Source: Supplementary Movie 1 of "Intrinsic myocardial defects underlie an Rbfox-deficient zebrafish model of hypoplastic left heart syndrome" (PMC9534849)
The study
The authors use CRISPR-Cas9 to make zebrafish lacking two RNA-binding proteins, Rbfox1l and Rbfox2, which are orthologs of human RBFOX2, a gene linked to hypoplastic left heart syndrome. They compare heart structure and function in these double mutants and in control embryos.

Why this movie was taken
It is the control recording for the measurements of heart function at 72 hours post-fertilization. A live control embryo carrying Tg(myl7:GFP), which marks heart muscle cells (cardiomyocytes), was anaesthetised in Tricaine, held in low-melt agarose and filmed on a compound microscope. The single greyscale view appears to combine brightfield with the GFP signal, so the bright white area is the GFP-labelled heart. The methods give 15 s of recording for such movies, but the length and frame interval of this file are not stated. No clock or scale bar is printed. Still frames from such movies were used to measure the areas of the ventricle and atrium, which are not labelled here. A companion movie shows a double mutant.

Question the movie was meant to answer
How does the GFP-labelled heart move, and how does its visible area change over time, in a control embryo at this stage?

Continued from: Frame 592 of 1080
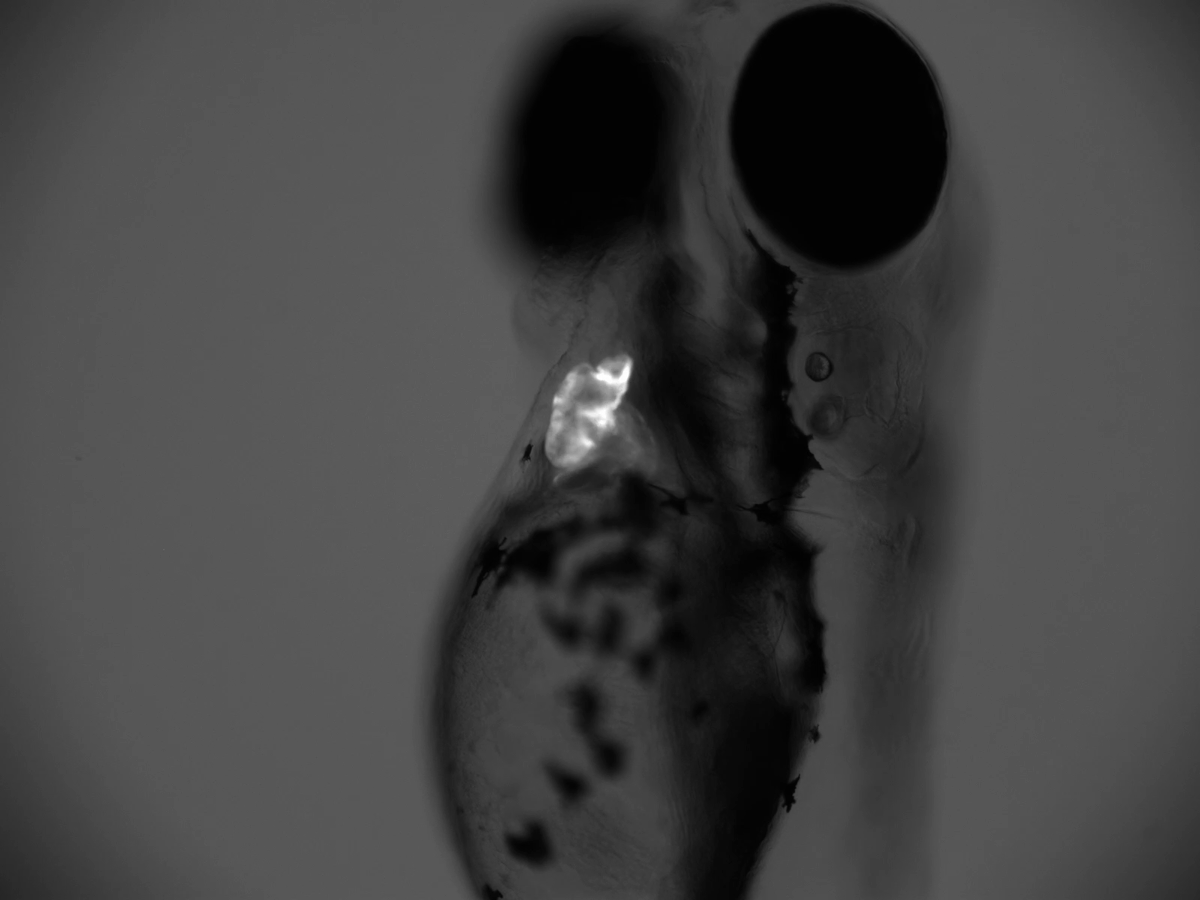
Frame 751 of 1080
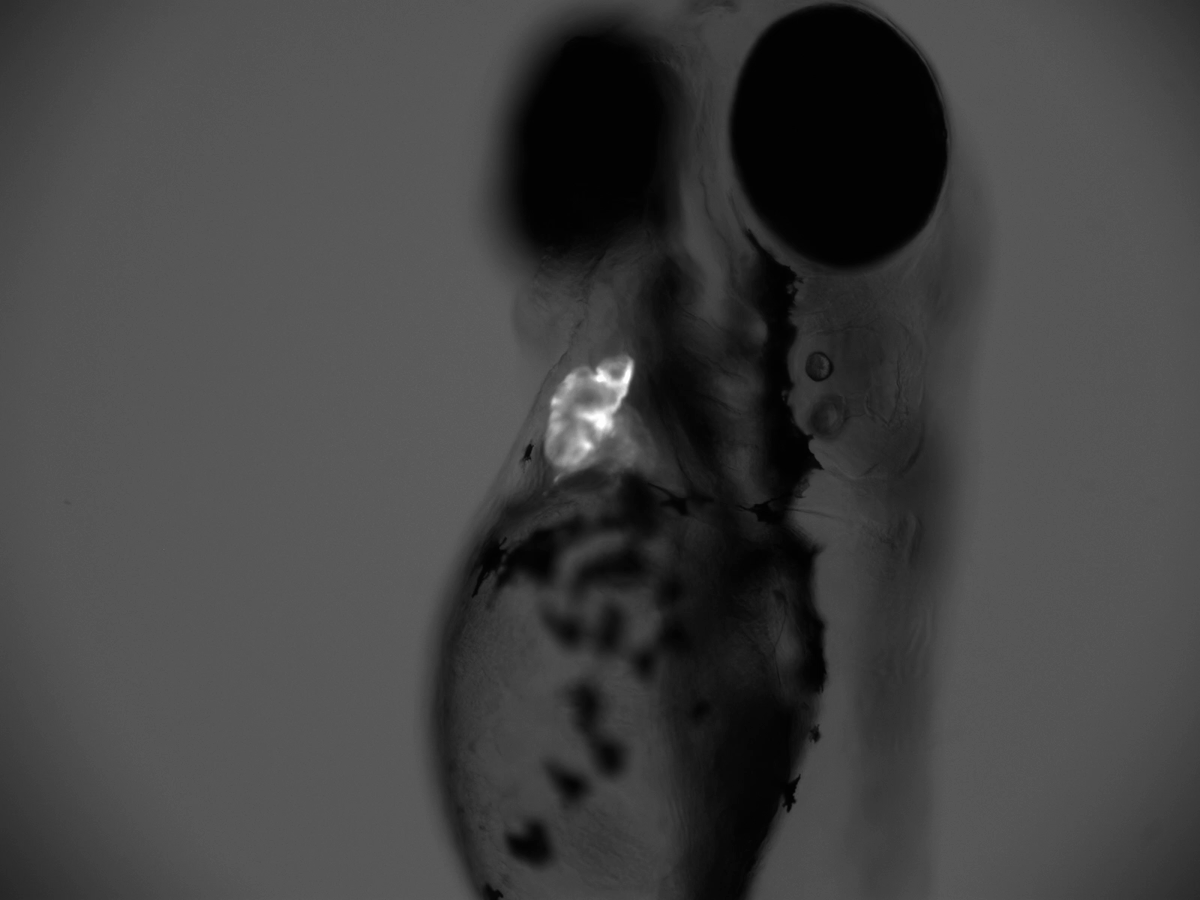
The heart keeps beating with the same coordination, and the ventricle returns to nearly the same small size. The atrium is refilling but is less full than in the previous note: its outer wall is fainter and its muscle is still patchy beside the canal. This supports reading the fuller outline there as a later phase, not dilation.

The ring at the head end adds a clue about the outflow. Its lumen is darkest and widest while the ventricle is large and beginning to contract, is partly narrowed now, and is flattest with a thicker lower rim when the ventricle is small and the atrium full. The outflow therefore narrows after the ventricle has begun to shorten. Its GFP-marked muscle may contract late, or elastic walls may recoil as ejection ends; tilt could also contribute.

Slightly less than four beats have passed since the previous view, at about 41 frames each, and thirteen beats since frame 211 also average about 41. That is roughly 1.75 beats per second if the file spans 15 s, with no sustained slowing.

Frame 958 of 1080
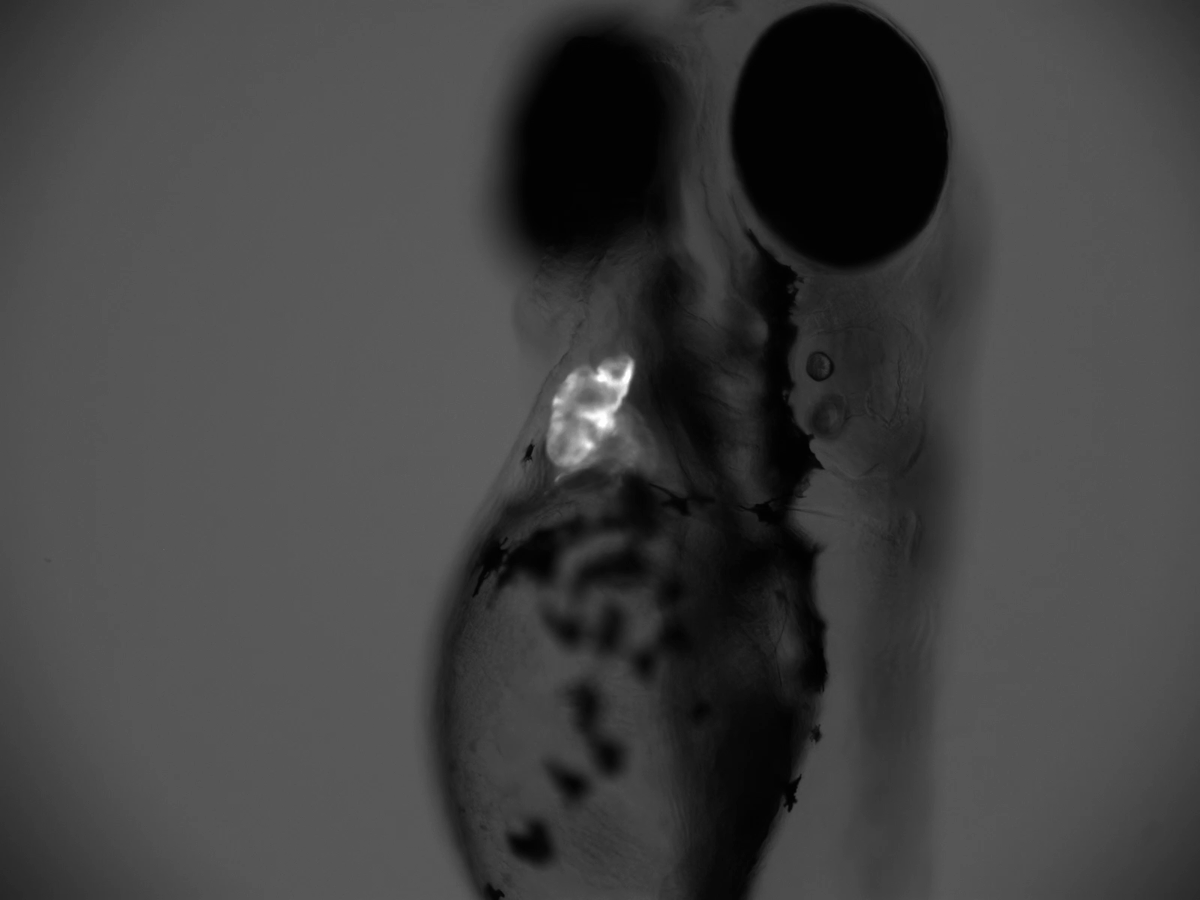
The heart keeps its coordinated beat, and its chamber sizes stay within the range already seen, giving no sign of dilation or weakening. It is slightly further into ventricular contraction than at the previous view: the yolk-side tip has drawn in a little more, and the atrium is fuller, with a clearer outer wall. The outflow ring is still partly open, which fits its proposed late narrowing.

In the latest beat, the ventricle was caught just starting to enlarge as the full atrium began to empty, and was large in the next image. Successive beats are caught at shifted phases, and put in order they show the ventricle filling over about a fifth to a quarter of the cycle and emptying over about two fifths. This relatively brief filling, matched to atrial collapse, supports atrial contraction as its main driver.

The GFP-marked strand near the yolk shows when the atrium is emptied or refilling and is lost when it is full, even with the ventricle small. It is therefore probably atrial or inflow wall rather than tissue exposed only by ventricular withdrawal.

Five beats average about 41 frames, so pacing remains steady.

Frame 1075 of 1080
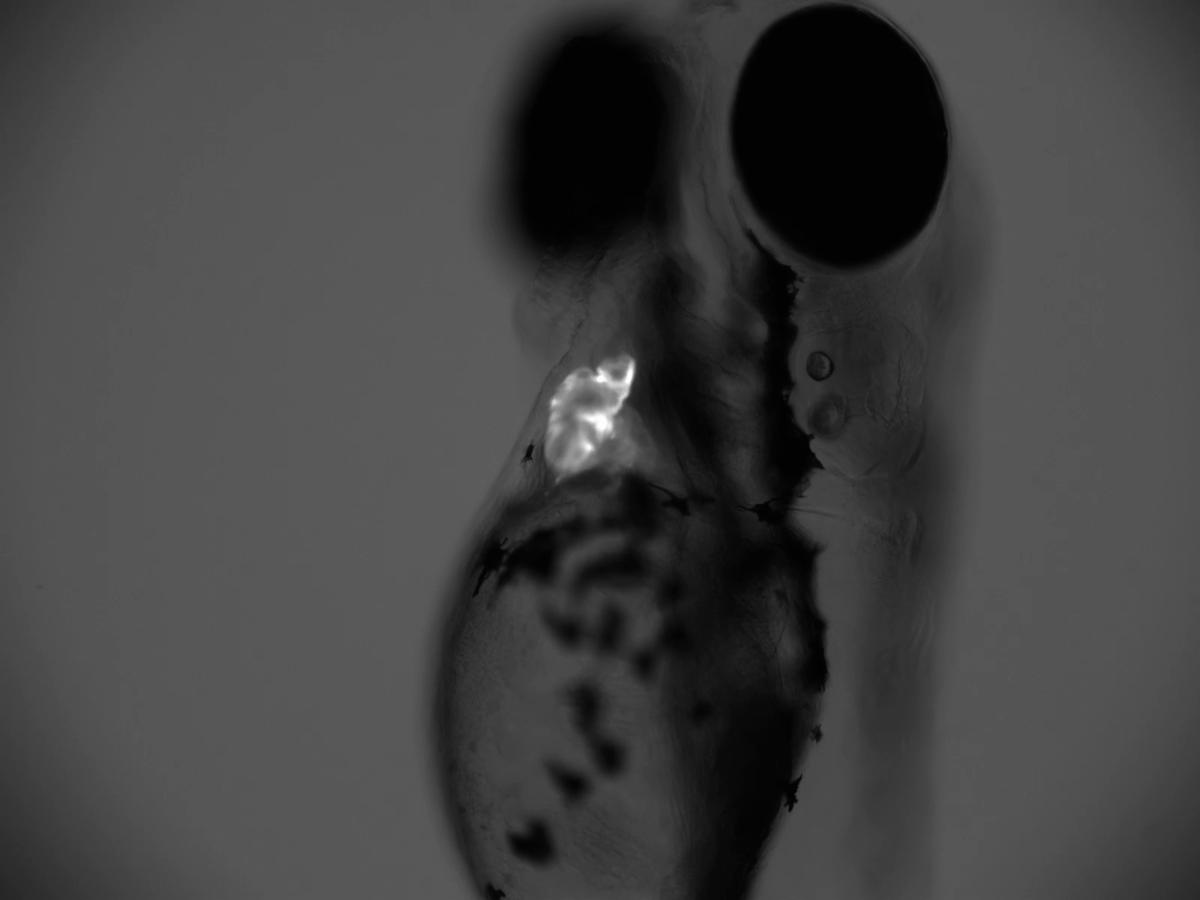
The heart is again emptying its ventricle, caught slightly earlier in contraction than in the previous note. The ventricle is larger, and its yolk-side tip is less withdrawn and closer to the strand near the yolk. The atrium has only begun to refill, without a distinct outer wall. The myl7:GFP bands already crowd beside the canal while the tip remains extended. Across beats the tip draws in about a tenth of a cycle after the belly-side wall, supporting the earlier view that shortening reaches the tip late. In other zebrafish, a fast ventricular conduction network is only starting to form at 72-96 hours, and full apex-to-base activation comes weeks later (PMC2430899), so an early spread from the canal is plausible, though shape change alone cannot give the order of electrical activation.

In the latest beat, the ventricle was small beside a full atrium, then nearly full with the atrium collapsed, and is now shrinking. Blood probably arrives in one brisk atrial push.

Nearly three beats have passed, at about 41 frames each. Across the recording, the control heart maintains a steady, alternating beat with repeatable chamber areas, a useful baseline for the mutants.

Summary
The control heart works as two pumps in series, with the atrium and ventricle alternating through about 26 beats. As the atrium empties, the ventricle fills and stretches (frame 31). Its cardiomyocytes then shorten, crowding the myl7:GFP-marked muscle and narrowing the lumens, while the thin-walled atrium refills (frames 211 and 592). Calcium-triggered actin-myosin sliding, delayed at the atrioventricular canal, would explain this order, but neither calcium nor blood flow is visible.

The file holds only 83 separate images, each repeated for about 13 frames, so there are about three per beat. One beat takes about 41 frames. If the file spans 15 s, that is about 0.57 s per beat, or 1.75 per second, possibly slowed by Tricaine. Such sparse sampling would also fit the reverse order at about 3.8 beats per second, but that is well above the 2.9 per second reported at 72 hours (PMC13262856) and would make ventricular emptying improbably brief.

Frame 1 resembles frames 211 and 751, so the recording opens on a ventricle late in contraction with the atrium refilling; the early stillness is one repeated image, not a pause. The rhythm continues to frame 1075 without evident dilation or weakening.

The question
The movie answers the motion clearly and the area change partly. The chambers change size in opposition: at frame 31 the ventricle is large and the atrium a small knot, whereas at frame 592 the ventricle is small and the atrium rounded and nearly full. The ventricle's belly-side and yolk-side walls move most, and its outflow end rather less. The projected area of the ventricle with its outflow falls by roughly 15 percent in each contraction, and its largest and smallest values stay within about 2 percent from the start to the end of the recording. The beat is also regular: with slow sampling falling at shifted phases, each image lies within about 3 percent of a cycle of a constant rhythm. Atrial area is less certain because its wall is faint and overlaps the ventricle. Absolute area, volume and rate need a scale and timing, and one embryo cannot show variation among controls.

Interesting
When images from many beats are put in order, the ventricle fills over about a fifth to a quarter of the cycle, empties over about two fifths, and stays small until the full atrium collapses. Filling may depend largely on the atrial push, as reported in other zebrafish larvae (PMC8771564). I am fairly confident of the relative timing, less of the cause. Tracking blood cells while optogenetically pausing the atrium would test it.

The outflow ring is most open while the ventricle is large or beginning to contract (frames 31 and 1075), partly narrowed at 211 and 751, and flattest at 16 and 592. Outflow muscle may contract after the ventricle, or elastic walls may recoil. My confidence is moderate in the timing and low in the cause, since tilt could contribute. Fast light-sheet imaging of calcium and wall motion in three dimensions would separate these explanations.

The ventricular tip draws in about a tenth of a cycle after the belly-side wall: at frame 1075 muscle already crowds beside the canal while the tip remains extended. This could reflect delayed activation, or the tip being stretched by muscle that shortens first; the tip also lags during filling, so rocking of the whole chamber may contribute. I am moderately confident of the mechanical order, not of the electrical one. Voltage or calcium mapping, with and without a contraction blocker, would test it.

